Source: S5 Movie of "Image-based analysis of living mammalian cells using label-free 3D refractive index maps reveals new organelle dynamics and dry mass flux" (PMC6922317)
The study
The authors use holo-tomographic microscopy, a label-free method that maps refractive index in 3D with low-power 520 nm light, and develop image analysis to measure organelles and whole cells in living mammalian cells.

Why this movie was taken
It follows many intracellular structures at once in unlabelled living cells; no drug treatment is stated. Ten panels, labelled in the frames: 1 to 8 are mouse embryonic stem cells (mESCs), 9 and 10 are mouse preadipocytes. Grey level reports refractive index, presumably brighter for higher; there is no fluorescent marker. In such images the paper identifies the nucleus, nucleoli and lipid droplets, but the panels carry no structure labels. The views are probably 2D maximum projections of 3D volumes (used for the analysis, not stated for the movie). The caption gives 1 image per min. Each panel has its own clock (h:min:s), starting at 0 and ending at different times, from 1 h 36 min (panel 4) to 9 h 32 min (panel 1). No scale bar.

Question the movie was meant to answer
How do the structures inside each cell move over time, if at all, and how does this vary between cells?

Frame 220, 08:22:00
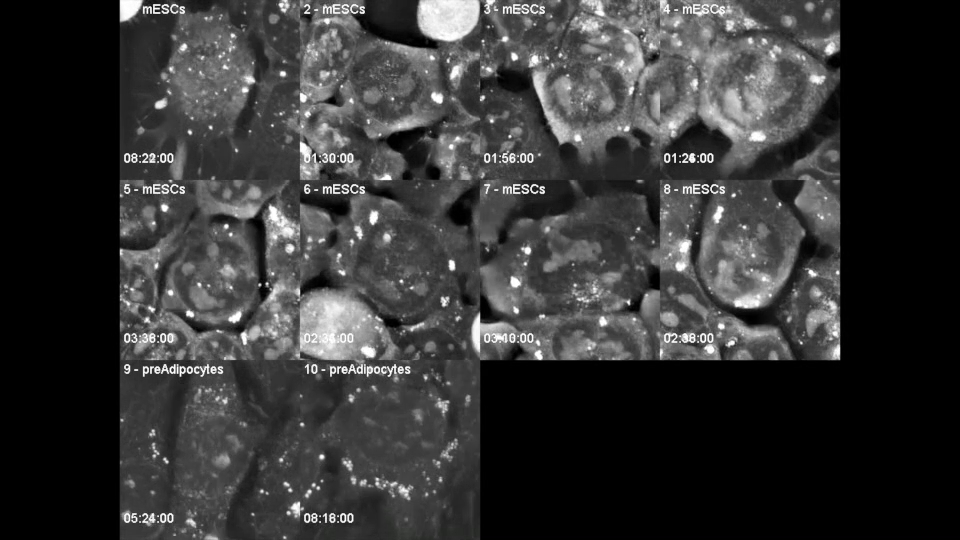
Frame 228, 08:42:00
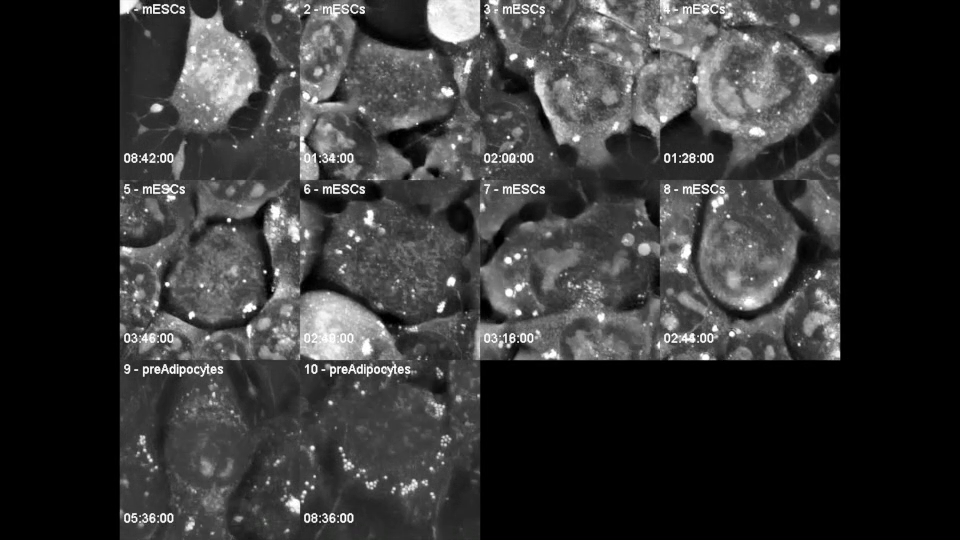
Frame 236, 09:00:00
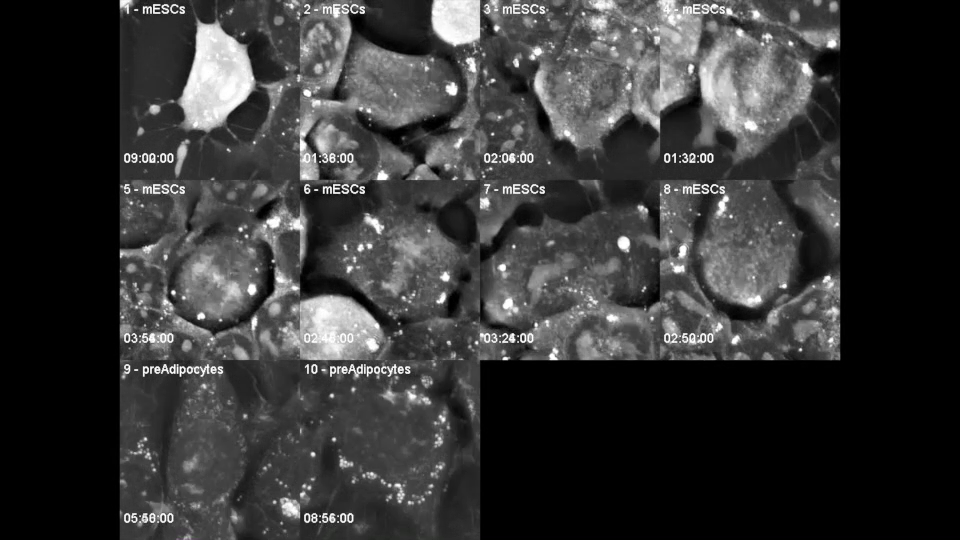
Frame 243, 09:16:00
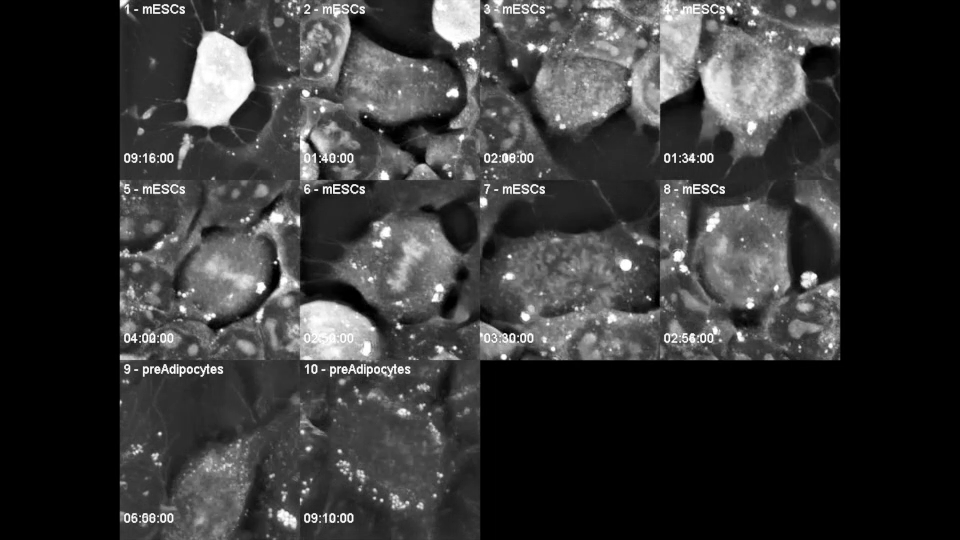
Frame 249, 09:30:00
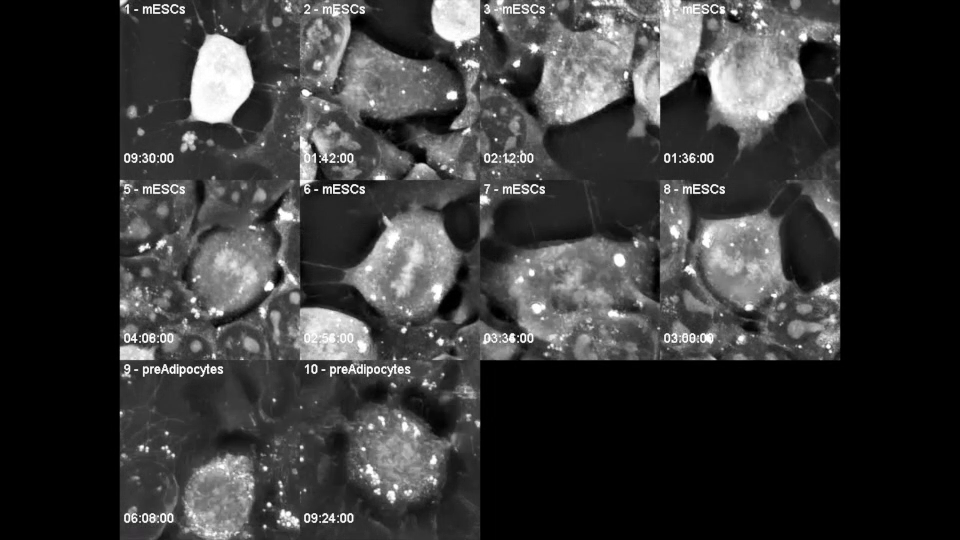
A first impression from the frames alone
Nuclei of neighbours that do not divide appear not to turn. Seen: beside panel 8, a neighbour's bar-shaped nucleolus and round companion keep nearly the same orientation and spacing for about 25 min, while the central nucleus finishes turning and disassembles. Beside panel 3, a neighbour's group of small nucleoli also keeps its arrangement through the final half hour or so. Inference: these are internal controls in the same field under the same light and focus. They suggest rotation is specific to a cell state rather than to stage drift, illumination or colony motion. The neighbours are cropped and were not scored in the notes.

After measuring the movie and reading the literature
Neighbouring nuclei mostly stay still, but not always
In these stem-cell movies, nine of ten tracked nuclei beside a cell about to divide turned little while the dividing cells' nuclei spun, so the spin is not a camera effect; but one neighbour and one of three newly divided cells also turned a lot, so spinning cannot be taken as a strict mark of a cell about to divide.

What could not be tested comes first: the fields are cropped, the neighbours' fates are unknown, and central cells were selected for turning. So no test here can measure how strongly rotation depends on cell state, and the cause was not examined.

The first reader noted that nuclei beside the cells in panels 8 and 3 kept their orientation near the end. That stillness is real. Registering each nucleus step by step, the panel 8 lower-left neighbour varied by about 10 degrees in 22 min and the panel 3 lower-left neighbour by about 12 degrees in 19 min. The same method recovered a 522-degree turn in the panel 8 centre. Nine of ten neighbours had medians of 2-18 degrees per 25 min, against 34-97 degrees for five measured centres. Stage rotation, focus change or rigid colony turning therefore cannot produce the central spin. That part of the inference holds.

The stronger inference, that turning marks a cell state, is not established. The window is too short: the panel 3 centre itself stayed within about 9 degrees for about 32 min before turning over 150 degrees. The panel 8 neighbour used as a control swung about 40 degrees and back in the preceding hour. One of ten neighbours, in panel 6, turned about 95 degrees in 45 min (52-98 over settings), though it may itself have been nearing division.

Movie S1 gives cells of known history. One of three tracked daughters, separated by about 7.1 h, turned 89-132 degrees about 2-3 h later, with a nucleolus visibly sweeping round. This is the only clear counterexample, and its sister overlaps it. Two of three daughters and five of five HeLa nuclei stayed within about 11-36 degrees, which fits the first reader. Both S1 mothers showed only about 50 degrees of rocking over 4.7 h, but their tracks stop before rounding, and the paper's own S10 includes comparably small turns, so they do not prove division without rotation.

The best reading is that rotation is an intermittent activity of individual nuclei, not strictly confined to the hours before mitosis; it may still be more frequent then. The paper's workflow begins by cropping cells that show rotation and its plots follow those. I found no neighbour or daughter scored there. It cites nuclear rotation in other cell types and in migrating fibroblasts, so the kind of event is known; only the neighbour and daughter comparison is left as new. Deciding it needs every nucleus in uncropped fields scored blind to fate.

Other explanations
1. Rotation belongs to a pre-mitotic state and still neighbours are earlier in the cycle (first reader). For: medians 2-18 against 34-97 deg per 25 min, 2 of 3 quiet daughters, quiet HeLa nuclei. Against: the one turning S1 daughter; the panel 8 neighbour's 40 deg swing; panel 3 centre within about 9 deg for frames 3-63, about 32 min, so 25 min of stillness cannot show state. The contrast is also biased, because centres were selected for turning. Strict rule about 15%; enrichment before mitosis stays open and is quite possible.
2. Whole-field artefact (stage, focus, camera): excluded as cause of the central spin, since neighbours in the same panels stay still; under 3%. Light as a cell-level trigger is not tested.
3. Neighbours held still by crowding or nuclear shape: not testable in cropped views; about 10%.
4. The exceptions are tracking errors, overlap or out-of-plane tilt: weaker for panel 6 (NCC about 0.9, visible turn) than for the overlapped S1 daughter; about 15%.

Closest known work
PMC6922317 (source; the only paper opened): same rotation and movies, but only selected rotating cells are scored. It cites nuclear rotation in epithelial, nerve and HeLa cells since the 1950s, a dynein role, mouse oocytes and migrating fibroblasts, so rotation outside the run-up to mitosis is known in kind. What is left as new is only the comparison: 10 neighbours and 3 daughters scored beside 5 rotating mESC centres. PMC10338514 (abstract opening only): nuclear shape fluctuations rise in late G2/early prophase; shape, not turning. Seven searches (35-37 plus 34 on holotomography, nine in all) gave no closer paper. Kumar 2014 and Levy & Holzbaur 2008 on fibroblasts are leads from memory; searches for them did not return them.

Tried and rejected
Panel 5 left neighbour: track lost (NCC 0.36-0.43, runs off the panel and onto the label), rejected despite nominal -297 deg. Panel 6 right neighbour after frame 74: cropped, rejected. Panel 5 centre: poor NCC, not used. S2: no nuclei visible. Frame blending (doubled clock digits, larger change every fifth frame) handled with multi-frame steps and repeats at other steps. HeLa tracks were not checked by eye. S1 mother tracks (NCC median 0.75-0.81, min down to 0.42 at step 4) end at frames 263-273, while both cells are rounded by 290; late turning there could be missed. The fourth S1 daughter was not tracked.

